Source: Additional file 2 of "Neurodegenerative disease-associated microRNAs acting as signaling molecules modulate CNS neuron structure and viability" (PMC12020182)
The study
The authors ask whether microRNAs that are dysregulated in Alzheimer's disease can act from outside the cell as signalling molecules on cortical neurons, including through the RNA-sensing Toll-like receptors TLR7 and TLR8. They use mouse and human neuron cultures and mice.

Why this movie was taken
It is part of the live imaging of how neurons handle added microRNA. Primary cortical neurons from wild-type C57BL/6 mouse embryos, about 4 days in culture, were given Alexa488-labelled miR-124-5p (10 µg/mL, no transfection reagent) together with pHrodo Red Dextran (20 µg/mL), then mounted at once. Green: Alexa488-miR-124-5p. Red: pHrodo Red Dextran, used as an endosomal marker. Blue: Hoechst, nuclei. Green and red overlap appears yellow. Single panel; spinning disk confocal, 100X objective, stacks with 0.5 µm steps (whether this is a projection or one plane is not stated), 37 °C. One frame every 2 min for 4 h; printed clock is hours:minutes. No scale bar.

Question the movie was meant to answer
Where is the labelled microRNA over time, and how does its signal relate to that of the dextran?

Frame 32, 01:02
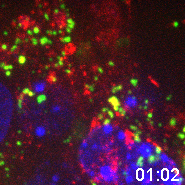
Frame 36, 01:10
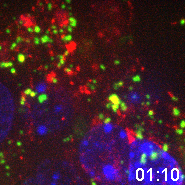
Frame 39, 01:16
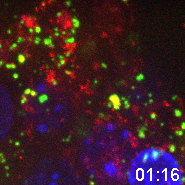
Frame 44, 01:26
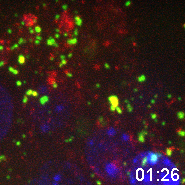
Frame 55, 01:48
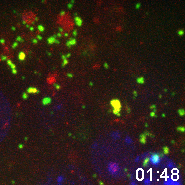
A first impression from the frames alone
Nuclei and dextran haze fade while many RNA bodies stay sharp, and RNA motion nearly stops. Frames: between about 01:10 and 01:36 most nuclei, the dextran net and several RNA-free dextran bodies weaken. Many RNA bodies remain sharp, and independent movements become rarer afterwards. The lowest-right nucleus stays bright, so general bleaching does not explain it. Inference: the imaged depth may have shifted to a layer where RNA sits on the substrate or in thin processes; neurons may have retracted or lifted; or light or reagent stress may have reduced transport. The apparent rise in RNA with dextran afterwards could then partly come from sampling another layer.

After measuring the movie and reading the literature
Nuclei and dextran fade; RNA dots remain
About 40 to 100 minutes into this movie all five measurable nuclei and the dextran haze fade while most labelled-RNA dots stay visible, probably because the imaged depth shifted relative to the cells (not tested, as the image stacks are unavailable).

The test that would settle this cannot be run: the original stacks and focus record are not available. What follows separates what is seen from what is inferred.

Seen. All five measurable nuclei dim, and the red haze falls to under half. Of 74 RNA dots marked before the fade, 64 keep at least 30% of their contrast, and the nine unsaturated ones followed throughout keep their width. So the first reader's main picture is right. Three details are not. The fade starts gradually at about 00:40-00:48. The lower-right nucleus, offered as proof against bleaching, also halves, then partly recovers, as does the bottom nucleus. And RNA motion declines from the first minutes in the same bodies, with no step at the fade.

Inferred. A change in sampled depth is the best account, at about 60%. The central nucleus shrinks and loses its chromocentres one after another, as a section sliding off a sphere would show; two of five nuclei partly return; red in an apparently cell-free area dips and recovers, though drift and stray light confound this. Against it, sharp RNA dots rule out a simple shift of one thin plane, so a thick section or projection must be assumed. I also withdrew one argument: dots over nuclei are lost more often by 03:20 (5 of 11 against 2 of 29), but mostly at one nucleus pair and not during the fade. Cells lifting off adherent RNA remains a serious rival, about 22%, and the medium's reported difficulties keep it alive.

The miR-92a movie fades too, later, and its RNA dots then fade as well; the free-dye movie does not fade. Two of two RNA movies against none of one dye movie invites an RNA effect, but there is one field per condition, and neurons fixed at 4 h with the same RNAs still have red cytoplasm.

The useful consequence is narrow. In this movie red-green correlation rises from 0.34 to 0.64, yet red contrast at 40 tracked RNA bodies is flat; what goes is RNA-free haze. Cleaner yellow later in the movie is therefore not by itself more delivery. The correlation does not rise in the miR-92a movie, so I claim this for one movie only. The paper's own statement that endosomal dextran is unchanged agrees, and its Fig. 2e prints the fade without comment. Whether depth changes affected its averaged RNA curves cannot be told. Focus drift in long recordings is ordinary; I score this as a probable imaging artefact.

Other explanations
Cells lifting, rounding or retracting from a layer of adherent RNA: about 22%. For: dots stay sharp while all nuclei go; motion declines; ester cells are stable; the recording medium (NEUMO with SOS) did not sustain healthy neurons in PMC7642238, where in violet light cells survived only in that paper's own medium. Against: no visible condensation or blebbing, 2 of 5 nuclei partly recover, the cell-free area changes too. Without stacks this gives nearly the same picture.
RNA-specific early toxicity or dextran release: about 6%. For: fade in 2 of 2 RNA movies, 0 of 1 ester movie. Against: one field each; cells fixed at 4 h with the same RNAs still show red-filled cytoplasm (Fig. 2c).
Photobleaching as main cause: about 5%. For: some late loss in RNA dots (median amplitude 205 -> 119 from f55-60 to f115-120) could be bleaching. Against: nuclear shrinkage, partial recovery, stable ester nuclei.
Display rescaling or other: about 7%. Against: nuclei in one frame behave differently and change shape.
Motion loss is probably separate, since it starts in the first minutes. Settling, local sample drift, maturation, adherence and light stress were not separated. Red spots in the ester movie also slow, but less (38% -> 19% of steps >2 px).

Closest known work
Nearest: PMC5943362 (opened), which states that thermal drift, uneven slides and 3D cell motion take samples out of focus in time-lapse. Same kind of cause; differs in being yeast bright-field with z-stacks. What is left as new is only the caution for this movie: overlap rises because haze is lost.
PMC12020182 (source, opened): same movies, fade printed in Fig. 2e and not discussed.
PMC7642238 (opened): NEUMO medium and light toxicity in neurons; supports a rival.
PMC8718804 (opened): blue light lowers whole-cell migration of PC3 cells; not vesicles.
Listings only: PMC12465337, PMC6946540, PMC8475950.

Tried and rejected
Splice or repeated frames: none. Bleaching as main cause. Sudden motility stop at the fade: decline is continuous. Rising dextran in RNA dots during the fade: not seen in the 40 tracked bodies. Preferential loss of dots over nuclei as support for a depth shift: withdrawn after removing duplicates, testing by nucleus and seeding forwards. Pearson rise as a general effect: it does not repeat in the miR-92a movie (0.26-0.39, then 0.07). Discarded: N2 half-maximum areas after about f46, where the threshold fails; first puncta script; fixed-box reading of N4, replaced by a drift-corrected one.

